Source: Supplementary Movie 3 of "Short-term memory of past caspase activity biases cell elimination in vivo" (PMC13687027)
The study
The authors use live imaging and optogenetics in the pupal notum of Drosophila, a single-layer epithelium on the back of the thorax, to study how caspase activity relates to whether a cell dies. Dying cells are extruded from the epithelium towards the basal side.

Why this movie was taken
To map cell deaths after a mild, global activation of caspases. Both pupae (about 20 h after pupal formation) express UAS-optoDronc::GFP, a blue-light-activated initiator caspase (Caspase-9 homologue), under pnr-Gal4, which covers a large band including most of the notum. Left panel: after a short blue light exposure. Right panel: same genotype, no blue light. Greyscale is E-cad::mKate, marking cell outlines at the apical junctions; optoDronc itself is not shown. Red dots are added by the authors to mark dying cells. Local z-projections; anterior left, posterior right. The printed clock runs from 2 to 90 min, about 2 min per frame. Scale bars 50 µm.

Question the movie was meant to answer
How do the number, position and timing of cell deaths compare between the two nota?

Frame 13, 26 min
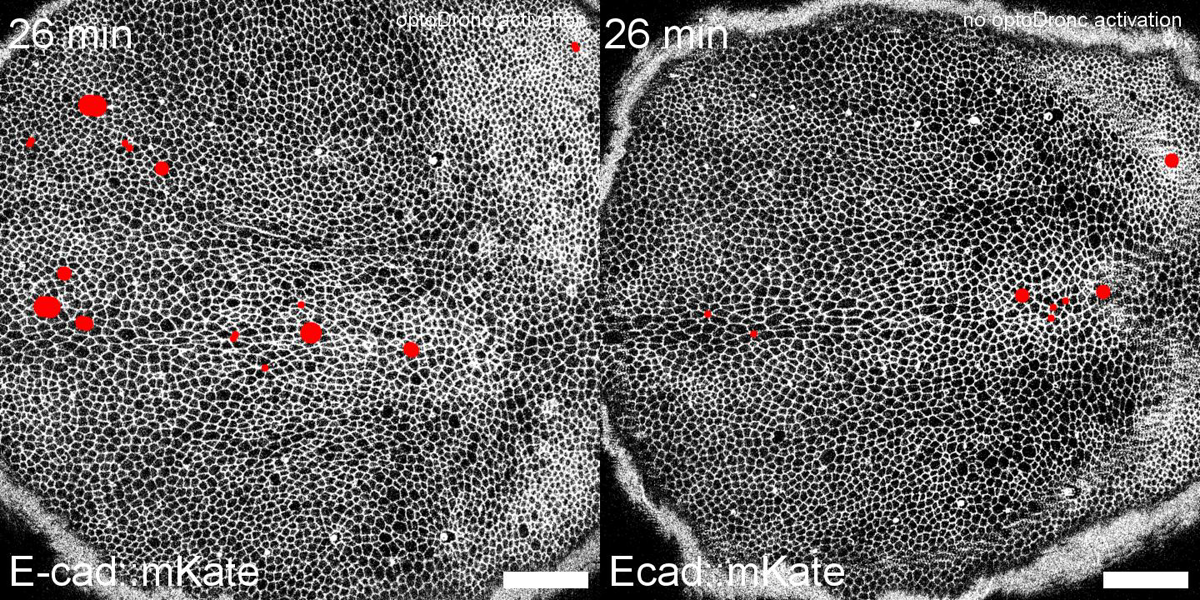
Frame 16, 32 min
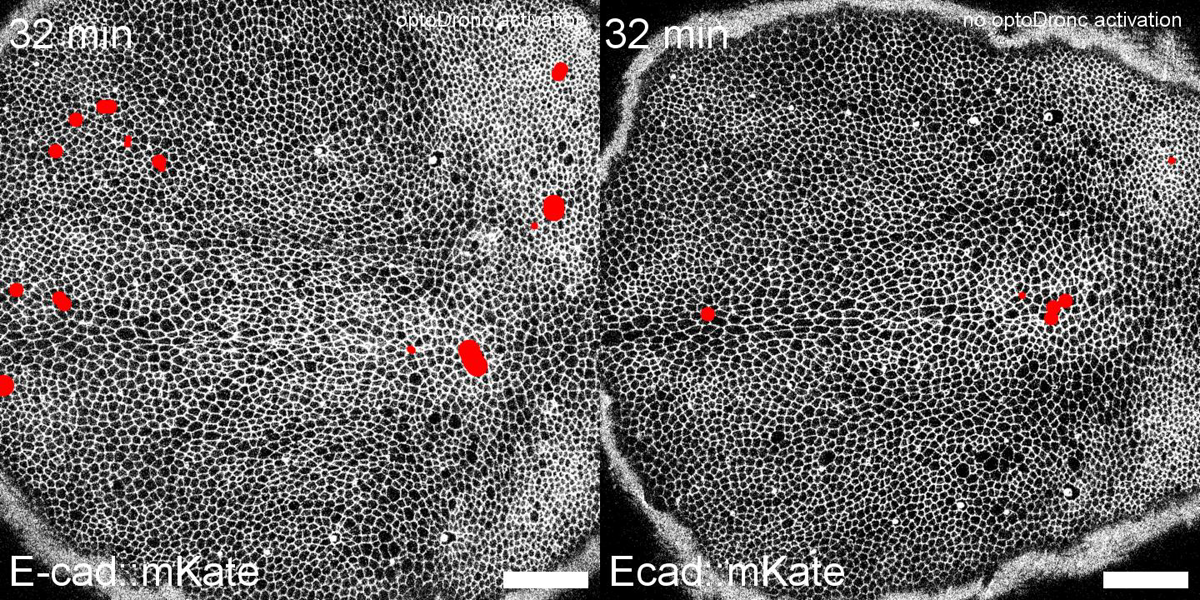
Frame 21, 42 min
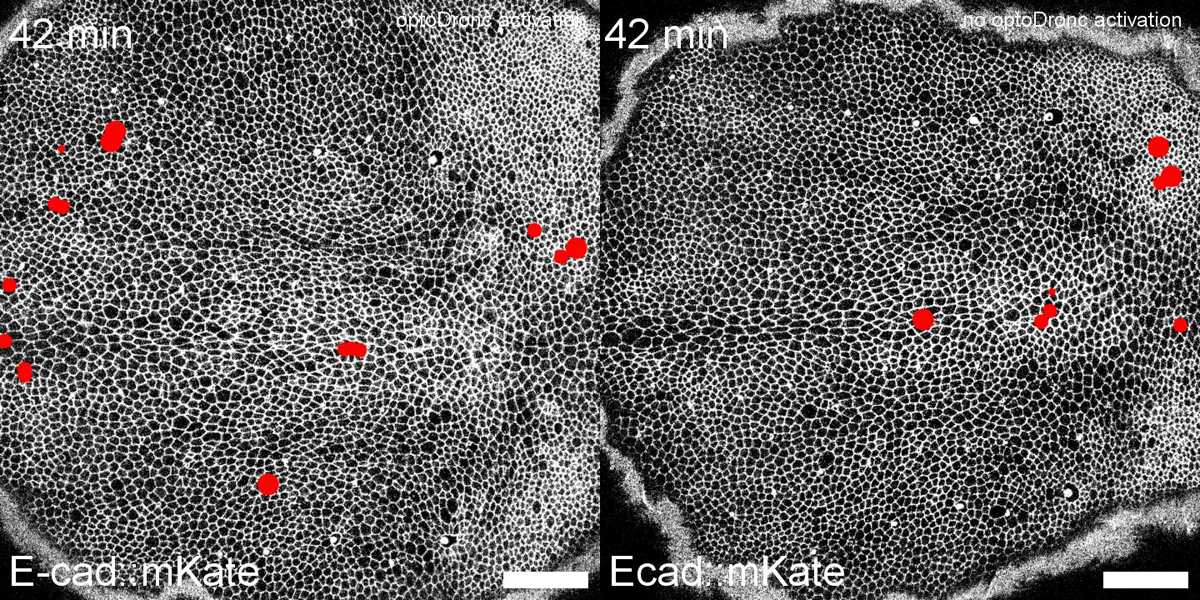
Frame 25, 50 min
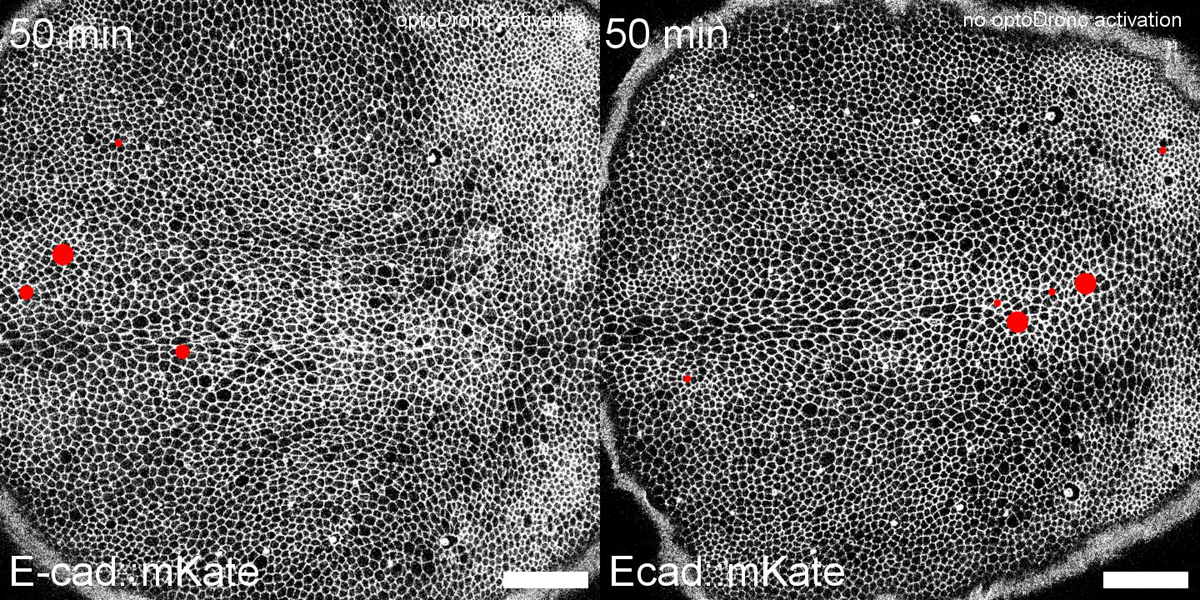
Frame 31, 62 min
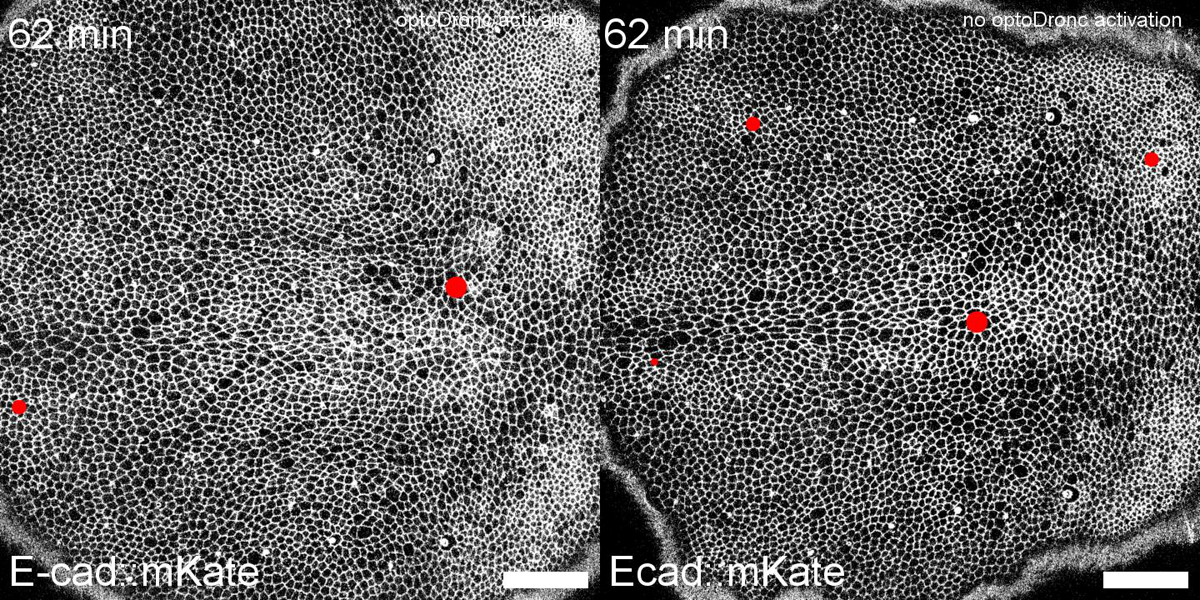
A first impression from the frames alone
Neighbours that die together often form short linear files rather than compact clumps. Seen: four touching exposed posterior midline cells are marked together in a diagonal file from 28 min, three exposed central midline cells in a row along the body axis from 36 min, and an elongated pair at the exposed posterior midline around 72-78 min. The unexposed posterior midline also has touching trios, so light is not required. Notes report that the four-cell file shrank in parallel for about 10 min before marking. Inference: files could be sister or clonal cells sharing caspase levels, cells aligned under shared mechanical load, or cells committing together before protection. Linear geometry is a specific clue not explained by a generally low local threshold.

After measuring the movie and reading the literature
Some dying neighbours line up, roughly by chance
One file of four touching cells does shrink and vanish together in the light-exposed fly tissue, but only 2 of 12 groups of neighbours marked as dying together, in this movie and one sister movie, were straighter than 95% of random groups of touching cells.

The tests that would reveal a cause - lineage, junction tension, ERK and per-cell caspase - cannot be run on these movies, and the shape test came out against the general claim. Only 2 of 12 groups of three or more marks were unusually straight, where 0.6 would be expected.

Dying notum cells are reported to protect their neighbours for a while, so adjacent cells dying together are notable. The first reader proposed that such groups tend to form lines.

One example is real. Before any red mark covers them, four small touching cells lie in an oblique file near the posterior midline; by 38 min all have disappeared and the flanking cells have closed over the gap. Their areas fell to 12-31 pixels while 62 surrounding cells stayed near 69. The lowest cell led, so they did not shrink strictly in parallel.

The other examples are weaker. In the three-cell row, one cell seems to stay open for about 30 min after being marked, and new marks then appear beside it. A pair cannot test linearity. The unexposed 'touching' trio is a drawing effect: its starting dots lie 11-14 pixels apart with cells between, and fuse as the authors' dots grow.

For the general claim I grew random connected groups on one segmented frame and compared elongation. Random groups are often line-like: 79% of triples and 46% of quadruples are simple paths. Across the 12 groups in Movies 3 and 6, elongation matched chance (median p 0.53; KS p 0.85; Fisher p 0.12; 0.74 without the two straightest). Against this reading, the four-cell file (p 0.02) and a midline file of about seven marks in Movie 6 (p 0.012) are individually straight, and Movie 3 alone gives p 0.045, though its groups were noticed by eye first. Twelve groups could hide a modest bias, and Movie 6 was not segmented.

The Movie 6 file runs along the body axis, where sensitivity is reported to be high. Confining random groups to a stripe of half-width 6 pixels makes such straightness common (42%), but at 9 pixels it is 5%. A narrow primed stripe is therefore possible but unmeasured, and does not explain the oblique file.

The paper reports regional clustering; group shape was not found in the text read or in Supplementary Fig. 3. Clusters of various shapes are described in another fly epithelium. Valon 2021 was not opened. Conclusion: two files in two movies, no demonstrated preference for lines.

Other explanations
1. Narrow primed stripe sets the direction of midline files. For: Movie 3 row at 4 deg, Movie 6 file at 3 deg; midline sensitivity reported; GC3Ai-bright midline cells in Movie 8 and Fig. S3A. Against: needs a very narrow stripe; oblique file at 62 deg. About 50% as a contributor to those two groups only; untested directly.

2. Sister or clonal cells sharing caspase level. Not testable: no lineage before 2 min. The four file cells were already separate at frame 2. Large rounded cells appear to divide beside both Movie 3 groups, which shows no kinship. About 8%.

3. Shared mechanical load. Not testable without tension measurement. For: midline crowding is described. Against: pair angles spread from 11 to 90 deg in the exposed panel (not formally tested). About 8%.

4. Commitment before ERK protection acts. Fits co-death after one light pulse, predicts no line; no ERK signal in these movies, and no timing null was run. Cannot be scored for shape.

5. Marking artefact: dot growth and hand marking of several cells in one frame. Shown for the unexposed trio, probable for the row's third cell, excluded for the four-cell file.

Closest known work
NEAREST OPENED: PMC11472926, Yuswan et al. 2024 (passages). Clustered apoptosis of Drosophila larval epidermal cells when EGFR/ERK pulses fail; its S5 Fig legend describes 'various shapes and sizes' of clusters and counts of cells per cluster. Same: neighbours dying together. Differs: other epithelium; no test of linearity in the passages read.

PMC13687027 (source; passages): same movies; regional clustering and midline susceptibility. Group shape not found.

PMC12992536 (passages): elimination concentrated at the crowded notum midline. No group geometry found.

NOT OPENED: Valon et al. 2021 Dev Cell (source ref. 40), not found by search. The source describes its ERK protection of neighbours; whether it compares lines with clumps is unchecked, which limits any novelty claim. PMC10108703 and PMC10323232: abstracts only.

LEFT AS NEW: two individual straight files (one per movie) and the finding that group shape over 12 groups matches random connected groups.

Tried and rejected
Counting deaths from large dots: rejected because dots merge. Full five-frame disc fits: near-duplicates in overlapping blobs and 18-47% of red pixels unexplained, so groups were recovered again from newly appeared small dots. The methods disagree on group sizes (the Movie 6 midline file has 4 fitted marks in a check) and totals (exposed panel 75-79), so Movie 6 sizes are approximate. Pair orientation: no common direction visible, not formally tested. Movie 8 dots, including a dense clump at upper left, persist over frames and were not extracted. Movie 5 showed small groups inside its boxes in the eight frames viewed. Movie 4 has no marks.

